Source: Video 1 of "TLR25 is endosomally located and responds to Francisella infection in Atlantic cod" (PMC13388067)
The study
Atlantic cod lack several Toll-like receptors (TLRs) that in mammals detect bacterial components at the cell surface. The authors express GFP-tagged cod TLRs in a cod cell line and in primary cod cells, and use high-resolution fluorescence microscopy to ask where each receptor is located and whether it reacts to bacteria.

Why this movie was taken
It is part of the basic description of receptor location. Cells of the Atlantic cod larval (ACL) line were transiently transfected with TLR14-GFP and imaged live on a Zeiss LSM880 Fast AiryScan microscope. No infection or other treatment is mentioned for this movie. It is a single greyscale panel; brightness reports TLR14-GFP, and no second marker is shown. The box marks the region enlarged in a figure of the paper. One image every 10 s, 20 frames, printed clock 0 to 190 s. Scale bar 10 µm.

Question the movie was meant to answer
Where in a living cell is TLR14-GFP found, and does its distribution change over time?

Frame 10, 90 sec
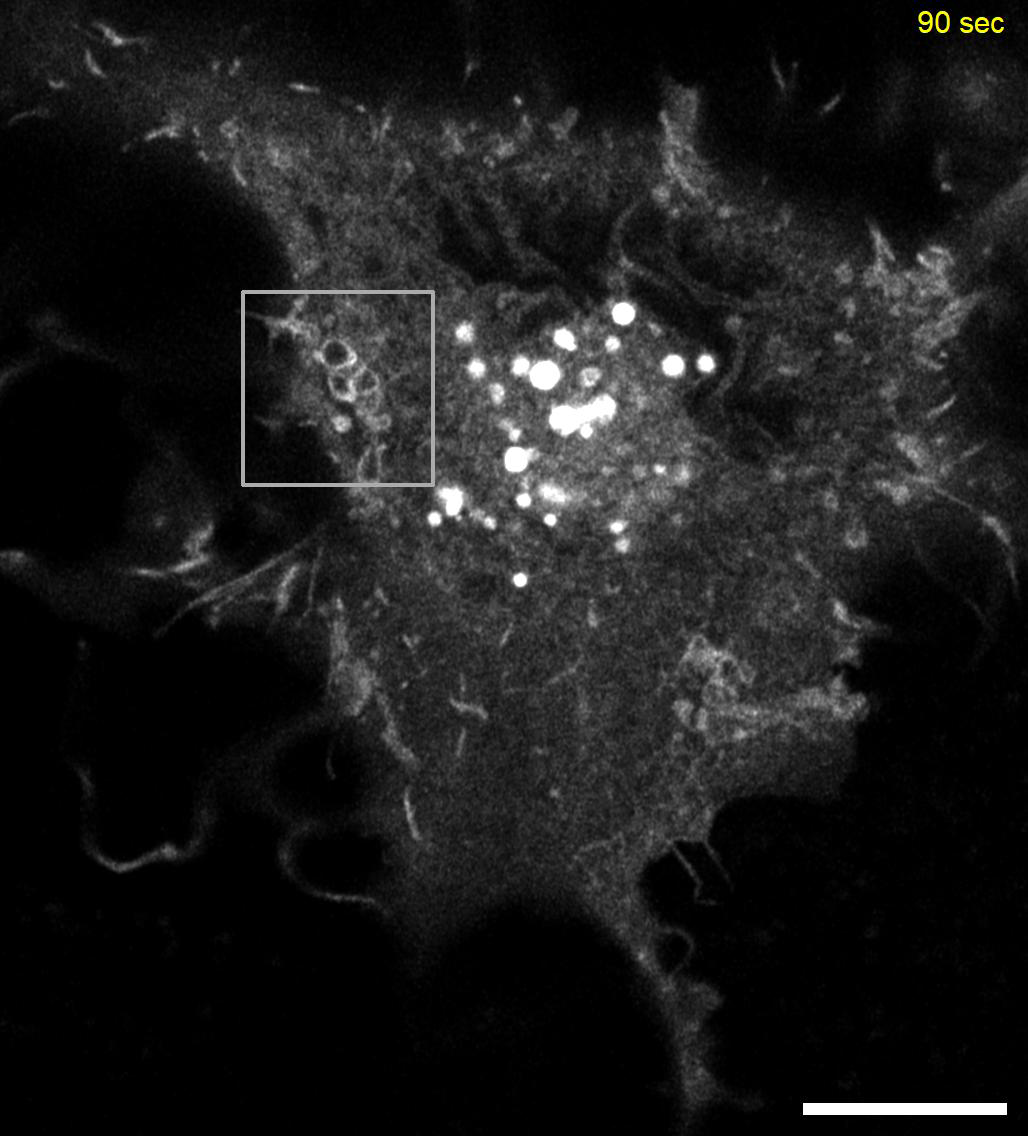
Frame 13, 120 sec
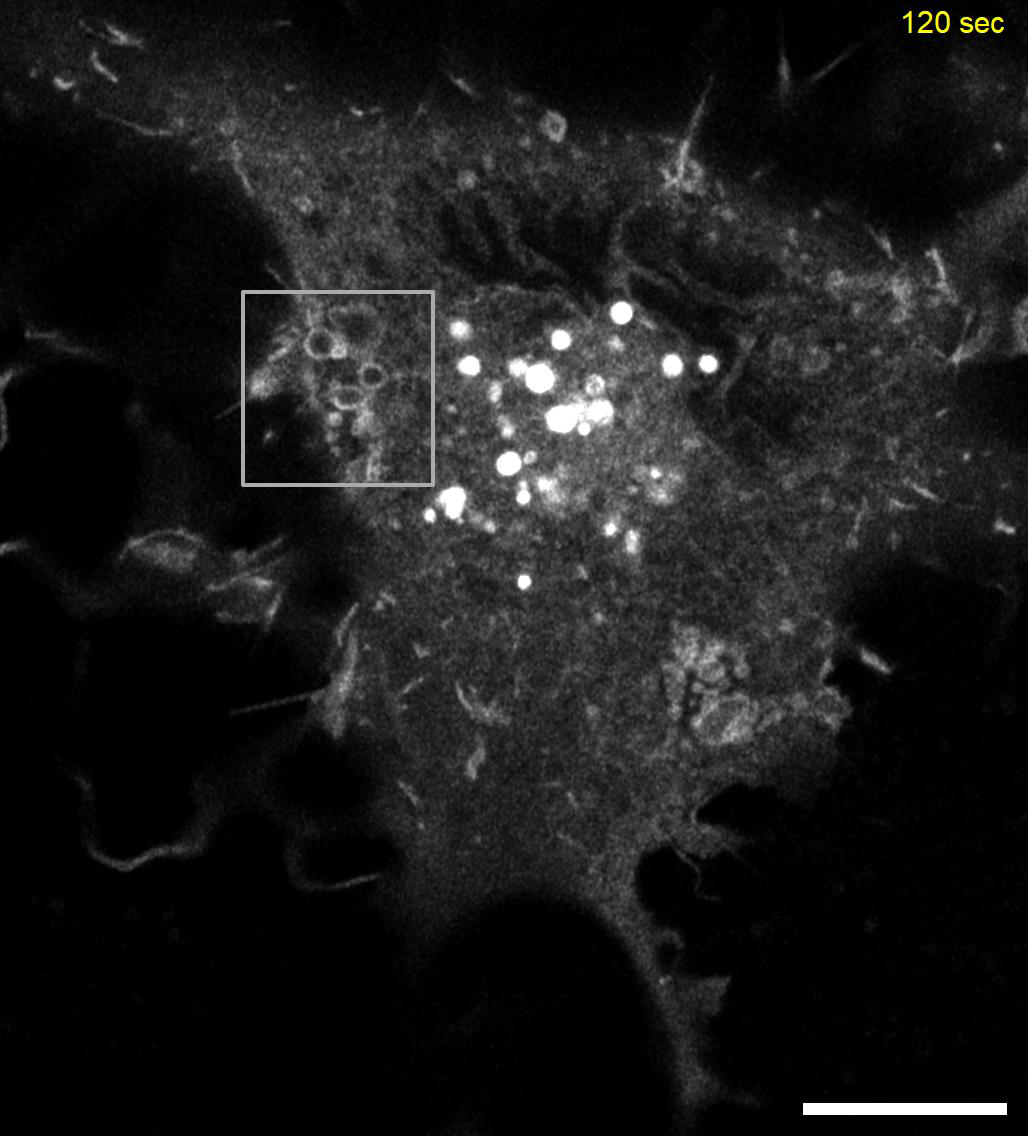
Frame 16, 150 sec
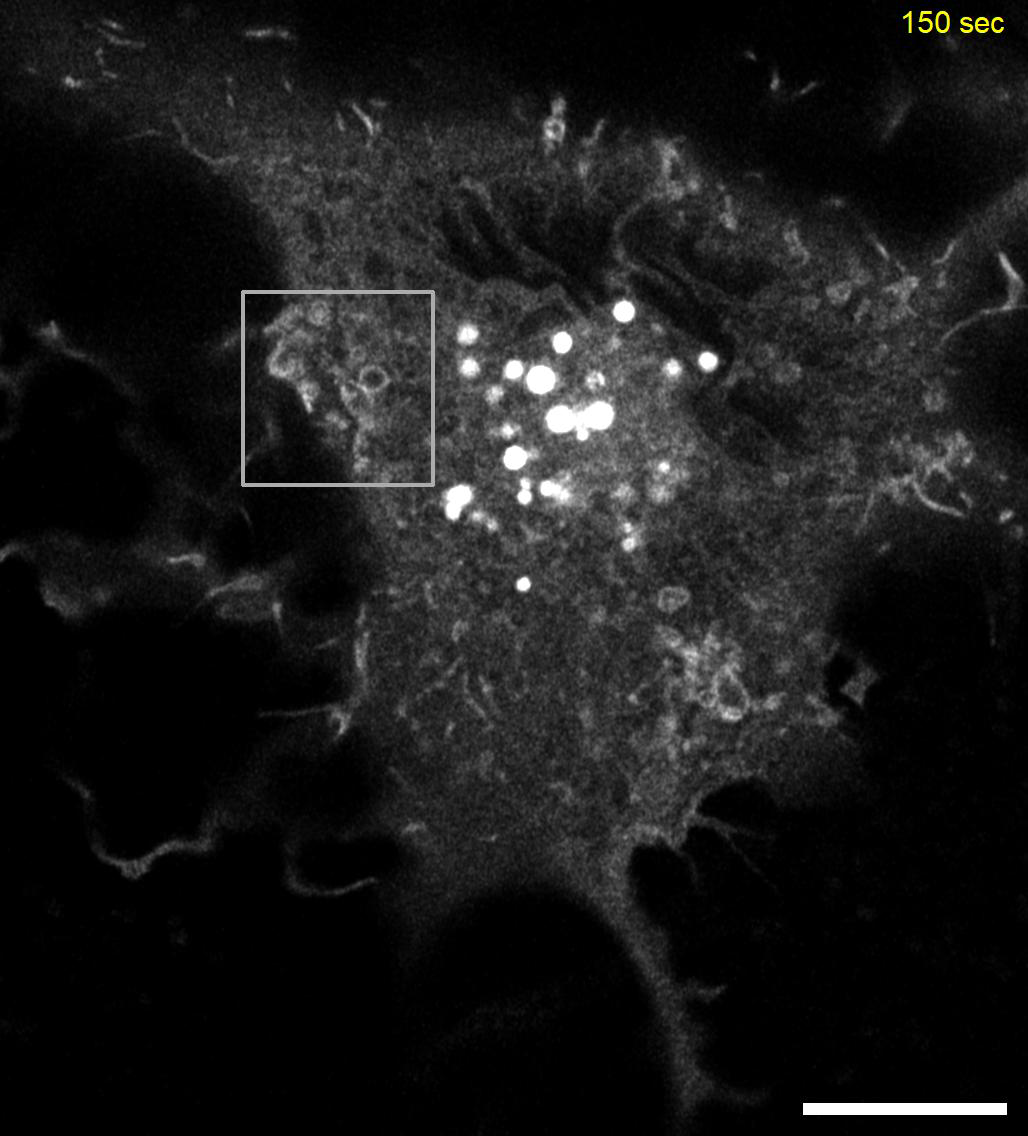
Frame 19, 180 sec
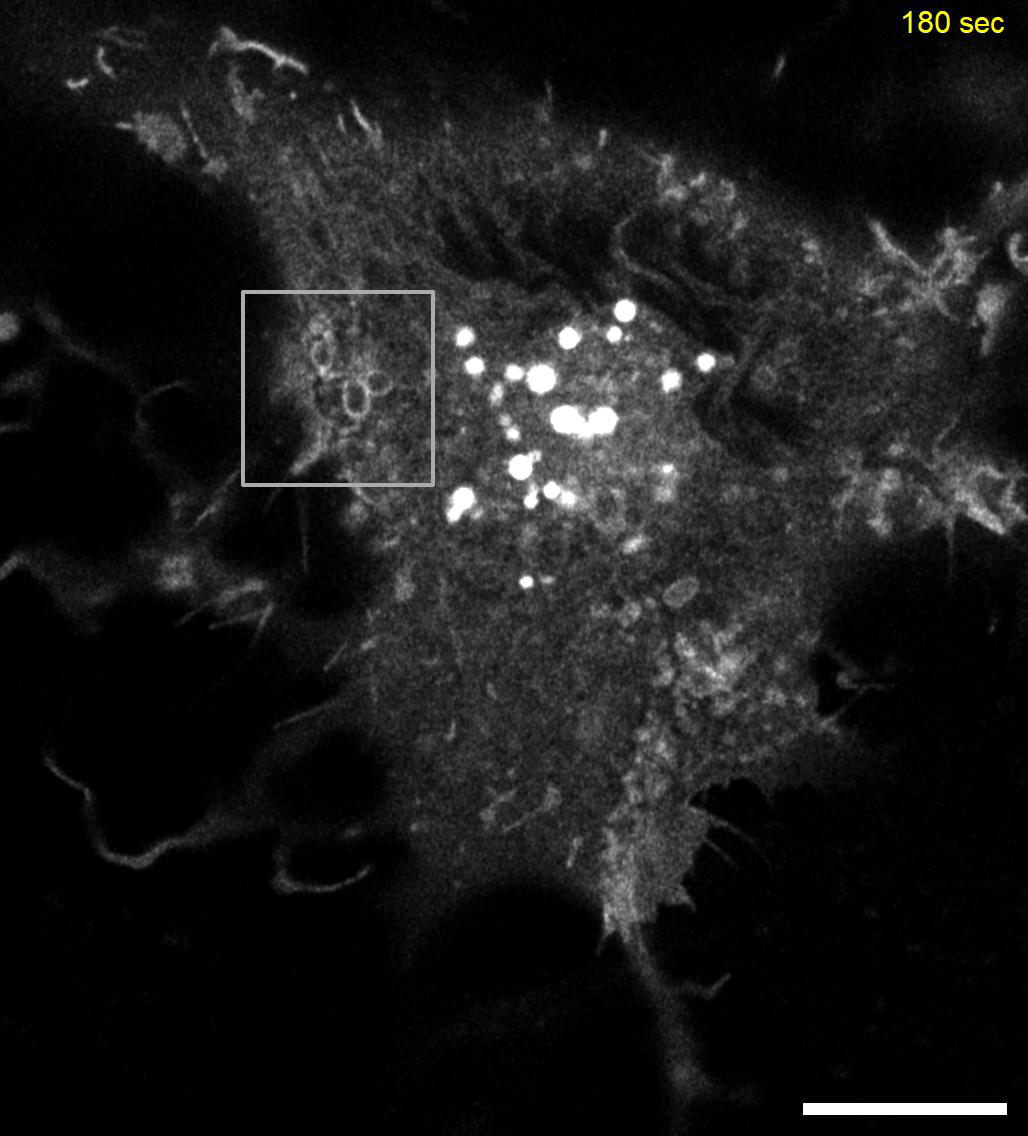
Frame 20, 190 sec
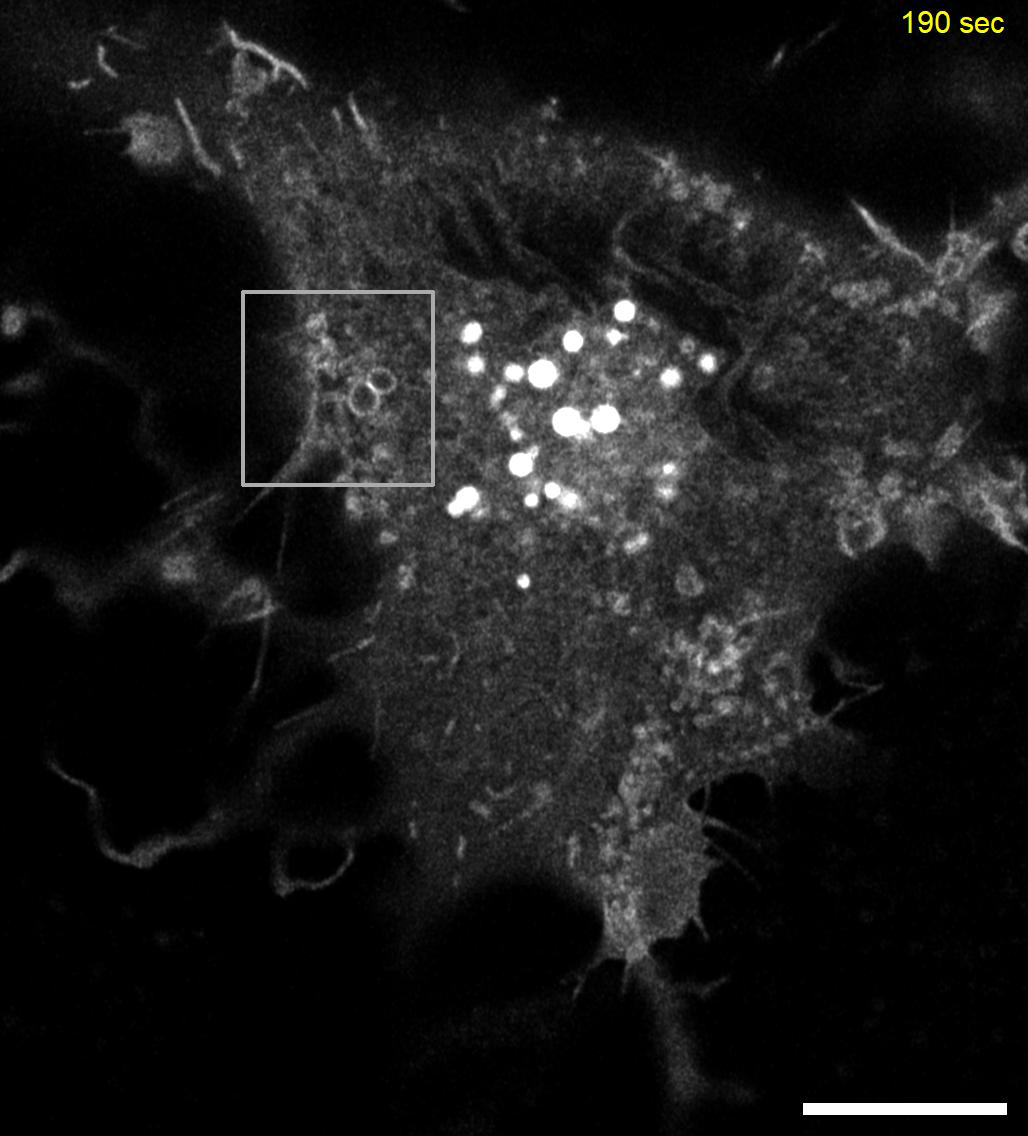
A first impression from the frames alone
Ring-forming activity spreads along the edge toward the lower process. Seen: the ring cluster is compact on the lower flank to about 150 s. From 160 s a chain of small rings and folds extends down the margin, and a toothed sheet opens at its far end by 180-190 s, roughly 10 µm away. The notes treat the cluster and sheet as separate events. Inference: they may be one laterally travelling zone of actin and ruffling activity that leaves TLR14-lined rings behind it. Known: actin and PI3K waves travel along the surface of other cells at about this pace. Independent ruffles that happen to line up would look similar.

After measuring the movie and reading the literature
Ruffling spreads along a fish cell's edge
In one cod cell, in one event, membrane folding and ring formation moved about 12 µm down the cell side in roughly 100 seconds and ended in a new spreading sheet, in an order that fits either one moving front or two patches that joined.

This rests on one event in one cell, and the tests that would settle its cause (actin or PIP3 sensors, inhibition, volumes, faster frames) cannot be run here. The order of onset also cannot tell one moving front from two patches that join.

Seen: a cluster of TLR14-lined rings grows on the lower flank from about 20-40 s, beside a closing gap. Small rings lie below it by 130-150 s, a chain reaches the lower margin by 160-170 s, and a toothed sheet spreads at 170-190 s. Brightness reaches half-rise at 84 s at the top of the measured stretch and 182 s at the bottom, 12 µm away, about 0.13 µm/s. All 13 positions rise, nearly in order. The same test gave such order for 20 of 20 artificial fronts and 17 of 20 artificial pairs of joining foci, but for 0 of 20 simultaneous and 0 of 20 random onsets. No other place matched: 0 of 500 paths in the cell and 0 of 343 edge segments. Focus and position near the nucleus are steady. The spread starts nearer 120-130 s than 160 s.

Against a clean wave: a lower fold brightens at 130-140 s, before the stretch above it reaches half-rise at 157-160 s; speed changes from about 0.05 to 0.2 µm/s; the first cluster persists. Against any strong claim: the path was drawn after seeing the event, only 9 of 86 automatic edge segments nearby passed even a looser test, the reversal is about one frame long, and a separate texture test failed on an artificial front. Two of four other margin areas also ruffle more late on, so coincidence remains possible.

I favour two foci that join, at about 0.5. Whether one recruits the other, and whether actin or PI3K drives it, is untested. That the rings here are macropinosomes is inferred from the paper's account of the boxed flank.

The paper uses this movie for TLR14 on ruffles that become macropinosomes; Fig. 1E shows only the box, and Fig. 2 shows stills of other cells. Neither covers the spread. The nearest paper, PMC8355319, already reports ruffles expanding laterally and yielding several macropinosomes in macrophages; dorsal ruffles travel at 0.12 µm/s in fibroblasts (PMC4289068). What is left is one cod-cell example with its timing. The observation holds, the single-wave reading is partly supported, and interest is low.

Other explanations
(a) One continuous travelling actin/PI3K front leaving rings behind it. For: rho 0.98, between the synthetic front and two-foci values; 0.13 µm/s is close to published dorsal-ruffle speed. Against: the lower fold brightens before the gap above it; speed changes about fourfold; the original cluster persists to 190 s; no actin marker. About 0.25.

(b) Causally independent ruffles that happen to line up. For: texture rises at 2 of 4 other margin areas over 150-190 s (top-left 1.9 to 3.7, right 3.6 to 4.6; top-right flat near 3; lower left falls 2.2 to 1.5); the lower ruffle has its own origin. Against: 0 of 343 other edge segments and 0 of 500 other paths match; random onsets give rho >=0.9 in 0 of 20. Lined-up independent foci would still pass the order test. About 0.2.

(c) Focus or shape change, or rings carried down from the cluster. For: single plane; new membrane enters the plane; rings cannot be tracked at 10 s. Against: stable perinuclear sharpness; a toothed free edge advances over empty substrate. About 0.05.

Also untested: brightness may report folded membrane rather than TLR14 enrichment.

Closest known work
Nearest: PMC8355319 (passages opened): in macrophages early ruffles expand laterally along the membrane, one ruffle area often produces multiple macropinosomes, and most form by collision of adjacent PI3K-rich ruffles. Same: lateral extension and several vesicles per ruffling region. Left as new: only that one cod-line cell shows such a spread with TLR14-GFP on the membrane, ending in a sheet, with its timing.

PMC4289068 (passages opened): circular dorsal ruffles travel laterally at 0.12±0.03 µm/s (0.21 in one example). Same: speed. Differs: dorsal ring waves, fibroblasts on patterns.

PMC5902610 (passages opened): travelling dorsal-ruffle waves move along protrusions with, or ahead of, the advancing edge. Same: ruffle band behind a sheet. Differs: RAB35- or PDGF-driven mouse fibroblasts.

PMC6413885 (passages opened): in Dictyostelium, cortical waves of different range give macropinosomes or lamellipodium-like sheets. Same: one system can give both forms. Differs: organism, wave markers.

PMC5481797 (not opened; abstract): dorsal ruffles as actin fronts.

PMC13388067 (source, opened): TLR14 ruffle to macropinosome, without lateral spread.

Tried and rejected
Global focus jump, drift and repeated frames as main cause: rejected. Simultaneous or random onset along the path: rejected by the validated half-rise test, 0 of 20 each. Uniform-speed single front: not supported (reversal at 10 µm, change in speed), but a single front of varying speed is not excluded. Texture-onset test: dropped, since it missed a synthetic front and depends on strip width. Independent onset at two foci: not excluded. Single-ring tracking was not attempted; 10 s spacing is too coarse. Actin/PIP3 imaging, inhibition and volumes cannot be run on this file.

